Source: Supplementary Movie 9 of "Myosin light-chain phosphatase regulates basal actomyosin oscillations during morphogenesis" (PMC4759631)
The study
The authors use live imaging of cultured Drosophila egg chambers, genetic mosaics and mathematical modelling to ask what flapwing (flw), which encodes a catalytic subunit of myosin light-chain phosphatase, does in the follicle cells, the epithelium surrounding the germline.

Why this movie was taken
It follows F-actin in a live stage 6 mosaic egg chamber, with focus on the basal surface of the follicle cells. Green is Lifeact-GFP, which labels F-actin. Red is nuclear RFP, the clone marker: cells with a red nucleus are controls, and cells without nuclear RFP are flw mutant (null allele flw FP41). Single panel. The methods give confocal z-stacks of 11-12 slices, 0.42 µm apart, every 30 s for live imaging; the file has 80 frames, but no clock is printed and the total duration is not stated. No scale bar is given for this movie.

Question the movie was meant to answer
How does basal F-actin behave over time in flw mutant follicle cells compared with control cells at this stage?

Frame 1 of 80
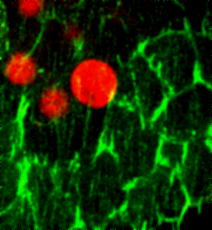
These are follicle cells, the epithelium enclosing the germline, viewed at the basal surface that faces the basement membrane. In wild-type chambers, parallel basal actin bundles lie across the chamber's long axis, and at about this stage the epithelium migrates collectively along its matrix, so the chamber rotates. Myosin II pulls on these bundles when its regulatory light chain is phosphorylated; Flapwing, a catalytic subunit of myosin phosphatase, removes that phosphate. Losing it should leave myosin overactive, and the mosaic tests what this does to basal actin beside control cells in the same tissue.

At the start, RFP-positive control cells occupy one corner, where Lifeact-GFP shows mostly thin, weak, roughly parallel fibres. The larger RFP-free region, presumably mostly *flw* mutant, has F-actin concentrated in thick, irregular cortical bands and at cell junctions, with fainter fibres across the cell bases. That fits altered contractility, but one frame cannot show tension or pulsing. The boundary is also uncertain, because a control nucleus above the shallow stack would be missed. The RFP nuclei differ in brightness and size, perhaps through marker dose and depth; the largest, smooth-edged one may even belong to another cell type.

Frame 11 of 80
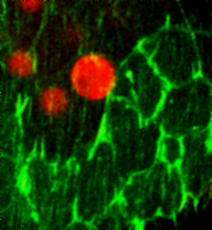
The *flw* mutant cells are rebuilding their basal actin at the edges more than across their bases. Near the largest RFP nucleus, one straight strand shortens and leaves a separate actin focus, while neighbouring strands join into a more continuous curved outline. Farther into the RFP-free region, the actin outline around a small cell base becomes rounder. Excess myosin tension could gather and reshape these cortical bands, though new actin assembly or a slight change in depth could also contribute.

A faint cytoplasmic RFP haze now fills the control cells, so the clone border can be followed even where no nucleus shows. Along it, fine actin spikes appear and persist, pointing along the fibre axis into the control region, and a junctional wedge lengthens the same way. They resemble the protrusions of migrating follicle cells, but stretched or retracting attachments are possible too, and which cell owns them is unclear.

Control fibres stay thin and parallel. The nuclei shift slightly in the direction the border spikes point, by at most about a fifth of a small nucleus's diameter, with no clear collective migration yet unless drift was corrected. No cell shows a convincing basal actin pulse.

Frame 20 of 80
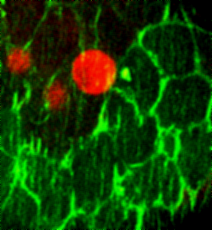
The *flw* mutant cells keep remodelling their basal cortex in separate patches, while fine parallel fibres persist across their bases. Below the small mutant cell, the actin band along one contact splits into strands, thickens, then thins near its junction. Actin builds up at that junction, which sends a spike along the fibre axis. Overactive myosin probably pulls strands toward such nodes, though local actin assembly or a separating contact could look alike. Near the large RFP nucleus, the actin focus enlarges and now carries RFP as well, unlike equally bright nodes elsewhere. It may therefore be a small control-cell fragment or a marker-filled vesicle wrapped in actin, and not simply a contractile node. Two mutant outlines beyond it become smoother arcs, consistent with cortical tension.

At the clone border, the wedge loses its lower limb, so its earlier lengthening was reversible, and the spikes change in shape and number, as dynamic protrusions would.

Nuclei and junctions shift together slightly along the fibre axis, which could be slow migration or drift. Control fibres stay weak; new curved actin beside a shrinking nuclear profile may partly reflect focus. No cell-wide actin pulse is convincing.

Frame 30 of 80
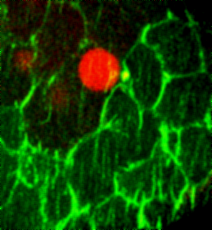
The *flw* mutant cells reorganise their clone-border actin from a ragged edge into smoother, continuous bands. The wedge beside the largest RFP nucleus thins and joins an arc along the border, while the tall spikes farther along persist at first, then mostly shorten. Excess myosin tension could straighten such a cortex, but reduced protrusion would also fit.

The focus beside that nucleus, now strongly RFP-positive, moves onto the border and becomes part of a vertex where cell outlines meet. At the next mutant junction a new spike grows in the opposite direction to the border spikes, so spike polarity is mixed. The small mutant cell's basal profile narrows to a slit as its wall thickens on one side, suggesting local contraction, or partial withdrawal from the basal plane. The node below it thins out, so actin accumulation there is reversible. Just beyond, individual parallel fibres strengthen, raising that cell's basal actin by only about a fifth, without a whole-cell pulse.

Control fibres stay weak. One control nucleus, previously dim, brightens for a few frames and fades while the others dim, so depth is shifting; this confirms that RFP can be missed and cautions against overreading small actin changes.

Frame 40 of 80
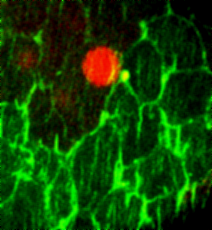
The *flw* mutant cells now reorganise their actin fastest around one cell's basal edge, where a spike becomes part of a strand spanning the cell base. Several spikes along its far contact shorten, but one lengthens along the fibre axis and meets the opposite contact, enclosing a small compartment. That pocket then narrows while actin thickens at the adjoining node, which extends a long process. Polymerisation probably drives the spike, with excess myosin gathering the node afterwards. A fold, or a neighbour entering the basal plane, could look similar.

The node that had thinned earlier is thus loaded again, so accumulation there recurs locally; two episodes do not establish a rhythm. The nearby contact weakens, while the slit-like cell stays narrow, arguing against brief flicker.

At the clone border the smooth arc persists with one tall spike, and actin shifts along it from the limb beside the large nucleus to a vertex. Control fibres stay weak, and neither genotype shows a convincing whole-cell pulse.

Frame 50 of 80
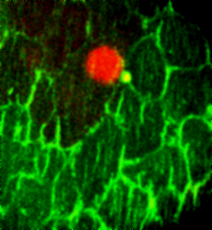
The *flw* mutant cells dismantle the actin compartment they had just built. The spike first links to the opposite contact and closes a pocket beside the loaded node, then shortens to a stub. The pocket opens into the cell base again, so a protrusion or transient strand is more likely than a fold or an intruding neighbour. The node meanwhile slims into a sharp junction that keeps its process. Along the same cell's far contact, an arched strand grows into a new spike pointing along the fibre axis, so actin is probably reassembling locally as older structures disassemble.

Next to it, actin almost fills the slit-like cell's opening by about frame 48, then clears so that the opening widens again by frame 50. Its narrowing is therefore reversible, as expected of a contraction that can relax, while the larger neighbour's edge becomes a continuous arc.

At the clone border the smooth arc was temporary: it fades into patches, while the remaining spike lengthens and a curved strand beside it meets a control-side outline. The pocket they enclose holds the cytoplasmic RFP haze, so it belongs to a control cell. Control fibres remain weak, and neither genotype shows a convincing whole-cell pulse.

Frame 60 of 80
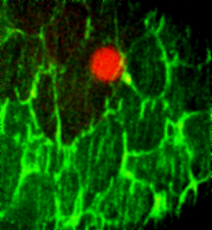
The *flw* mutant cells now gather actin into the wall of the slit-like cell. That cell's basal opening, which had briefly widened, shrinks steadily through the interval to a small ring, while the wall shared with its larger neighbour thickens into a node. The neighbour's smooth arc is drawn out into a straighter limb running into this node. Sustained local myosin pulling probably explains both changes, although partial withdrawal of the slit-like cell from the basal plane remains possible.

In the next cell, the spike at one junction shortens to a blunt stub and then regrows along the fibre axis, supporting repeated assembly and disassembly at one site. Farther along the clone border, an outline condenses into a node with a long process.

The pocket at the border also dissolves. Its spike joins the control-side outline as one long strand. The narrow base it encloses carries the RFP haze, so it is a control cell, and it tapers where mutant cells meet it. Control contacts and fibres appear somewhat more clearly while the large nucleus shrinks, as a plane moving toward the basal surface would produce; they remain much weaker than mutant actin. Whole-cell pulses are still not evident.

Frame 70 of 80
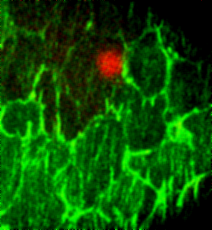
The *flw* mutant cells disperse one actin node while loading another. At the edge of the clone, the node with a long process first resolves into a box-like outline, then breaks into fine parallel strands across the cell bases. Next to it, a mutant-side outline closes into a smooth, rounded arc, which a spike enters from below. Local actin turnover under uneven myosin tension would fit both changes.

Around the slit-like cell, actin spreads into a broader mass and the opening stays small, consistent with sustained contraction. The adjoining contact loses its link to that cell's wall, leaving a bright, free-ended bar; actin loss there need not mean the cells separated.

A control cell briefly assembles a short basal strand, which arches toward its neighbour's contact and then fades. Strand turnover is therefore not exclusive to mutants, although theirs is more extensive. The large RFP nucleus shrinks and dims, so some of these changes may reflect depth. Neither genotype shows a convincing whole-cell pulse.

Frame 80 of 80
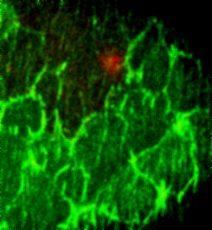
The *flw* mutant cells repair and tighten one basal outline while loosening others. The free-ended bar swings and lengthens toward the slit-like cell, rejoining its actin mass as a continuous contact that later thins. This supports the earlier caution that actin loss there did not mean cell separation. The slit-like cell's remaining opening fills into a compact node, consistent with sustained contraction or further withdrawal from the basal plane.

The node that had dispersed at the clone edge reloads into a solid mass, so accumulation recurs there too. The mutant cell beside the large RFP nucleus first thickens its border-side edge, then gathers actin into a corner node as its opposite wall weakens and the adjoining outline breaks up. Uneven myosin pulling plus turnover could do this, although that nucleus's further dimming suggests shifting depth.

Control cells change as well. The long strand beside the narrow control base swells into a wedge and sends a cross-strand to the mutant outline, before thinning and breaking. The neighbouring control cell assembles a second short strand near the first, about 13 frames later, which then fades. Control fibres otherwise stay weak, and remodelling remains local and unsynchronised, without a convincing whole-cell pulse in either genotype.

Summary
Follicle cells carry parallel basal actin bundles that myosin II can contract. Flapwing, as part of myosin phosphatase, normally restrains this pull. No clock is printed; one stack every 30 s would make the 80 frames about 40 min.

Control cells, recognisable by a cytoplasmic RFP haze even where no nucleus shows, kept thin, weak fibres; one made short strands near frames 63 and 77. RFP-free cells, presumably *flw* mutant, carried more F-actin, especially at edges and junctions, and rebuilt it throughout. The clone-border edge was spiky at frames 11-20, smooth at 40 and patchy by 50-60. One mutant cell built an actin-walled pocket around frame 40 and dismantled it by 50. Its node thinned around frame 30 and refilled by 40; a node at the clone edge dispersed by 70 and reloaded by 80. A small mutant cell's basal profile narrowed to a slit, nearly closed by frame 48, reopened by 50, then shrank to a ring and a node. Local excess tension combined with actin turnover probably explains these changes; myosin itself was not imaged.

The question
Partly answered. Basal F-actin is more abundant in *flw* mutant cells: the typical signal was about 2.5 times the control value at frame 11 and 1.9 times at frame 80. Nodes, spikes and contact bands assemble, disperse and sometimes reform (frames 20, 40, 60, 80).

Whether mutant F-actin pulses is not settled. No synchronous whole-cell pulse or period emerged: intensity fluctuated slightly more in mutant than in control regions in absolute terms, but no more relative to its level. In the companion stage 6 myosin movie, described as oscillating in mutant cells, the relative fluctuation was about twice the control's. Here, weak control signal and moving contacts blur the comparison, so smaller or cell-specific F-actin oscillations are not excluded. In wild type, basal myosin oscillations begin at early stage 9 (PMC5865161), so pulsing at stage 6 would be premature.

Control nuclei shrink and vanish while actin brightens in both genotypes, so the plane probably moved toward the basal surface. Traces from tracked cell outlines at fixed depth are needed.

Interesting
First, the small mutant cell loses its basal opening, but with a reopening at frame 50. Repeated contraction fits this better than one steady withdrawal, although leaving the matrix at the end remains possible. I am confident of the sequence, not its cause. Full-depth stacks with membrane and death markers would test it.

Second, spikes often align with the fibres (frames 20, 40, 60). In stages 7-8, basal filopodia all point in the direction of rotation (PMC7174421). Here the border spikes point the way the nuclei shift, but others point the opposite way, and the large nucleus moves less than half its starting diameter in 80 frames, whereas companion nuclei pass about five of their own diameters. Rotation may be nearly stalled, or drift was corrected. Single-cell membrane labelling would show which cells own the spikes.

Third, the compact actin focus beside the large nucleus also carries RFP (frames 20-60), unlike equally bright actin nodes, before fading by about frame 70. It could be a control-cell fragment or a marker-filled vesicle at the clone border. I am confident that RFP is there, but not of its identity; membrane, lysosome and death markers would tell.

